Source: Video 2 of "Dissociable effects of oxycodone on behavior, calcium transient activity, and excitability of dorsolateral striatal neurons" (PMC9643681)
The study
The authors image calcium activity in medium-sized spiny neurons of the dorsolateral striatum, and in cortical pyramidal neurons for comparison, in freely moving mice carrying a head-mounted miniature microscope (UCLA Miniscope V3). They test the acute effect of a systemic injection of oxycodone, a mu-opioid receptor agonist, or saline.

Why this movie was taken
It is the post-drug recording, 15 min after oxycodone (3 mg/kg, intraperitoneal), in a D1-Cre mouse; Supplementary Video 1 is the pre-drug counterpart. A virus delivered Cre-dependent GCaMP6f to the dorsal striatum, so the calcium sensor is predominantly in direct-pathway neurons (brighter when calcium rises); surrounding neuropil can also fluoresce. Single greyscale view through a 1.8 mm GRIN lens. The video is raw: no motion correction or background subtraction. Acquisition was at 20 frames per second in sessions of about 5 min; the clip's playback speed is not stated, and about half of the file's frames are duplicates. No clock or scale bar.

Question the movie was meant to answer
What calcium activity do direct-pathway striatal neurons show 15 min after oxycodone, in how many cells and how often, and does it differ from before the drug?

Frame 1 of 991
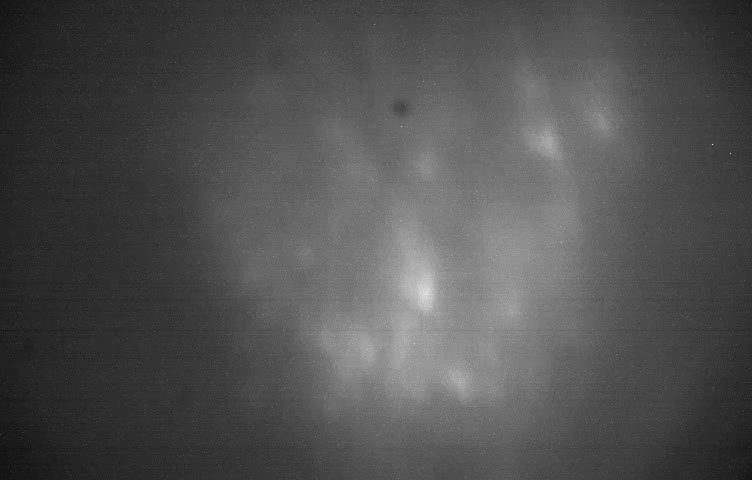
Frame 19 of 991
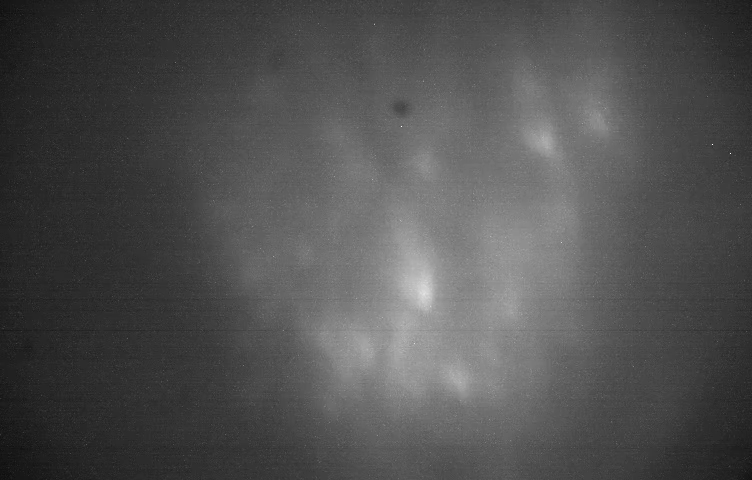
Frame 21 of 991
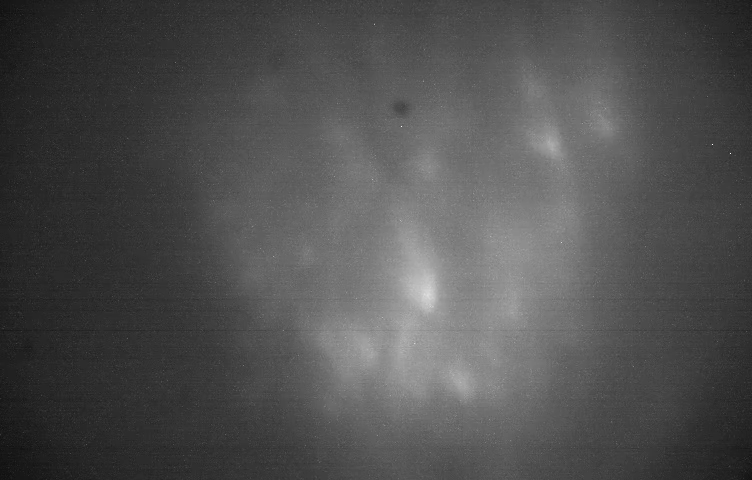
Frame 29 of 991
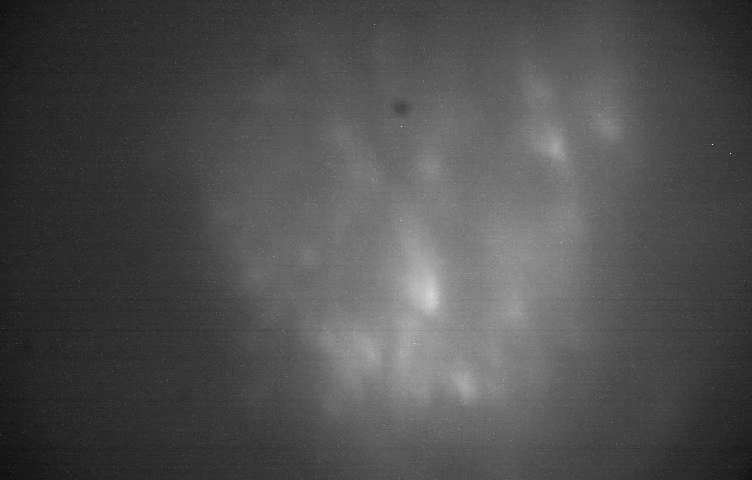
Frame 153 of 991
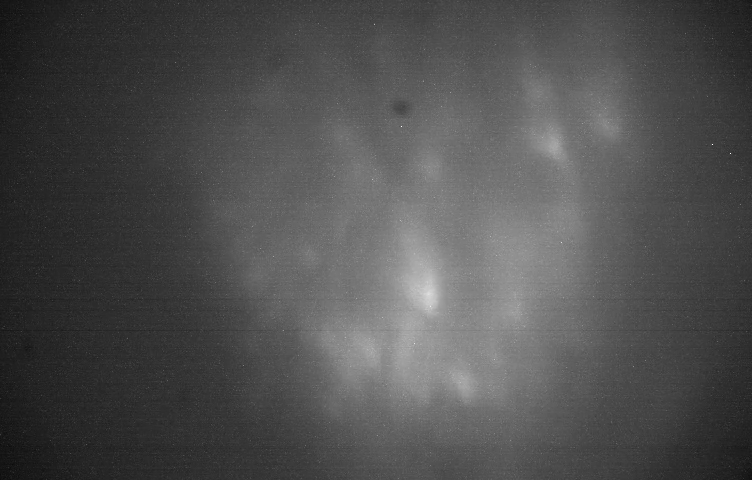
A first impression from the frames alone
Apparent total loss of local calcium events after oxycodone, including dim cells and neuropil. In these frames about six bright cells keep nearly steady GCaMP6f fluorescence, no dim neighbour emerges and no patch of neuropil flares. According to the notes, the pre-drug counterpart showed roughly ten local transients of about 5-20% over the same number of frames, including previously invisible cells, a process and a broad flare. An all-or-none loss across cells, process and neuropil points to a shared cause more than to a chance lull in a few overexpressing cells. Known biology: mu receptors on glutamate terminals can reduce convergent drive to spiny neurons, while opioid-raised dopamine should favour D1-cell responsiveness. The guess is that loss of excitatory drive outweighs dopamine at 15 min. A collective pause, a behavioural state such as immobility, or reduced detectability remain possible.

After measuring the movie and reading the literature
Striatal calcium flashes absent in post-oxycodone clip
In one short clip from one mouse 15 minutes after oxycodone, no calcium flash could be detected in direct-pathway striatal neurons, although the same field flashed repeatedly before the drug; this is an extreme excerpt of the fall in active cells that the paper itself reports.

The causal tests this finding needs (saline, behaviour video, the full session, an antagonist, a glutamate sensor) are not in the supplied movies. What can be tested is whether one post-drug clip from one D1-Cre mouse is silent.

It is. Before oxycodone, the field produces 13 separate local events above 3%, in somata, a process and a broader patch. Fifteen minutes after, it produces 0, and 0 at the lower thresholds. Noise is equal and fine texture is kept. Adding pre-drug events before processing recovers 22 detections at full size, 7 at half and 2 at a quarter. Ordinary events are therefore absent; strongly shrunken ones, and broad neuropil change, could be missed.

The other striatal pair falls from 69 to 6 events, so the direction repeats and the totality does not. Cortex is a poor negative control in these files: active area is equal, but counted events fall from 40 to 19 with flicker.

'Total' deserves little weight. The clip holds 496 distinct frames, probably 25-50 s of a 5 min session (inferred). Image motion is lower, and 28 of 31 pre-drug onsets fall in high-motion frames. Weighting by motion still predicts 6.9 onsets where none occurs, but from few bouts, and the 312 stillest post-drug frames have almost no pre-drug match. Starting instead from the paper's post-drug means, only 1-5 events would be expected. A strong suppression sampled briefly is enough; no all-or-none switch is needed.

The source paper already reports that suppression. Active D1 cells fall from about 36 to about 4 per session while locomotion rises, and Fig 2A appears to show this very field, flipped. Its D1 traces keep transients after the drug, and the D1 rate per cell is not significantly changed, against total loss as a drug effect. Its slices show fewer EPSCs, slight hyperpolarisation and nearly abolished D1 transients. Its Discussion proposes the first reader's mechanism, reduced glutamate release through mu receptors, and independent slices show mu depression of cortical and thalamic input. Direct inhibition is as well supported, and dopamine was not tested.

One leftover: four cells are steadily brighter after the drug while another dims. Refocusing or tilt explains this as well as biology does.

Verdict: the observation is real for this clip, its direction and proposed cause are in the source paper, and 'total' is unproven beyond 1 of 1 D1 post-drug clips.

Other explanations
1) Behavioural state or chance lull without drug effect, about 20%. For: mean image motion 0.21 post, 0.48 px pre. 28 of 31 pre onsets fall at smoothed speed of 0.4 px or more, where post has only 50 frames in 4 bouts; 312 post frames are below 0.2 px, where pre has 11 frames and 0 onsets, so most of the post clip has no matched control. Against: 6.9 onsets expected, 0 seen, though onsets cluster and the post bouts are few; the paper reports more locomotion after oxycodone, 8 sessions (Fig 1C). Image motion is only a proxy.

2) Reduced detectability, about 15%. For: 23% dimmer, shifted field, weak recovery of quarter-size events (2 detections), one bottom cell dimmer, compression untested. Against: equal noise, texture kept, full-size events recovered.

3) Overexpressing or damaged steady cells, about 5%: could explain constant bright cells, not silence of dim cells and the process.

4) Input loss versus direct postsynaptic inhibition: not separable here.

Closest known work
Nearest opened: PMC9643681 (source). Same: this video, fewer active D1 and A2A cells, same proposed mechanism. Differs: it shows residual transients. Left as new: only that this one excerpt has 0 detectable events.

PMC5882774 (opened at passages): mu agonist depresses cortical and thalamic glutamate input to dorsal striatal neurons; slices, no in vivo imaging.

Not opened: PMC7190836 (mu-receptor depression at dorsomedial synapses), PMC7854952 (mu receptors on vGluT2 neurons), PMC9374336 (cocaine lowers Tac2 D1 activity). Barbera 2016 (reduced MSN calcium after cocaine) is known only as cited in the source.

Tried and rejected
Hidden normal-sized transients: rejected by injection before processing (22 detections at full size); quarter-size events not rejected (2). Defocus as sole cause: texture not reduced. Frozen or duplicate footage: 1-2 near-identical pairs in 496 kept frames. Chance lull at the pre-drug rate: no silent pre window of 100 frames, but state is not matched. Immobility: not rejected for the 312 slowest post frames. My earlier statement that cortex is unaffected is withdrawn: area is equal but merged events fall 40 to 19.

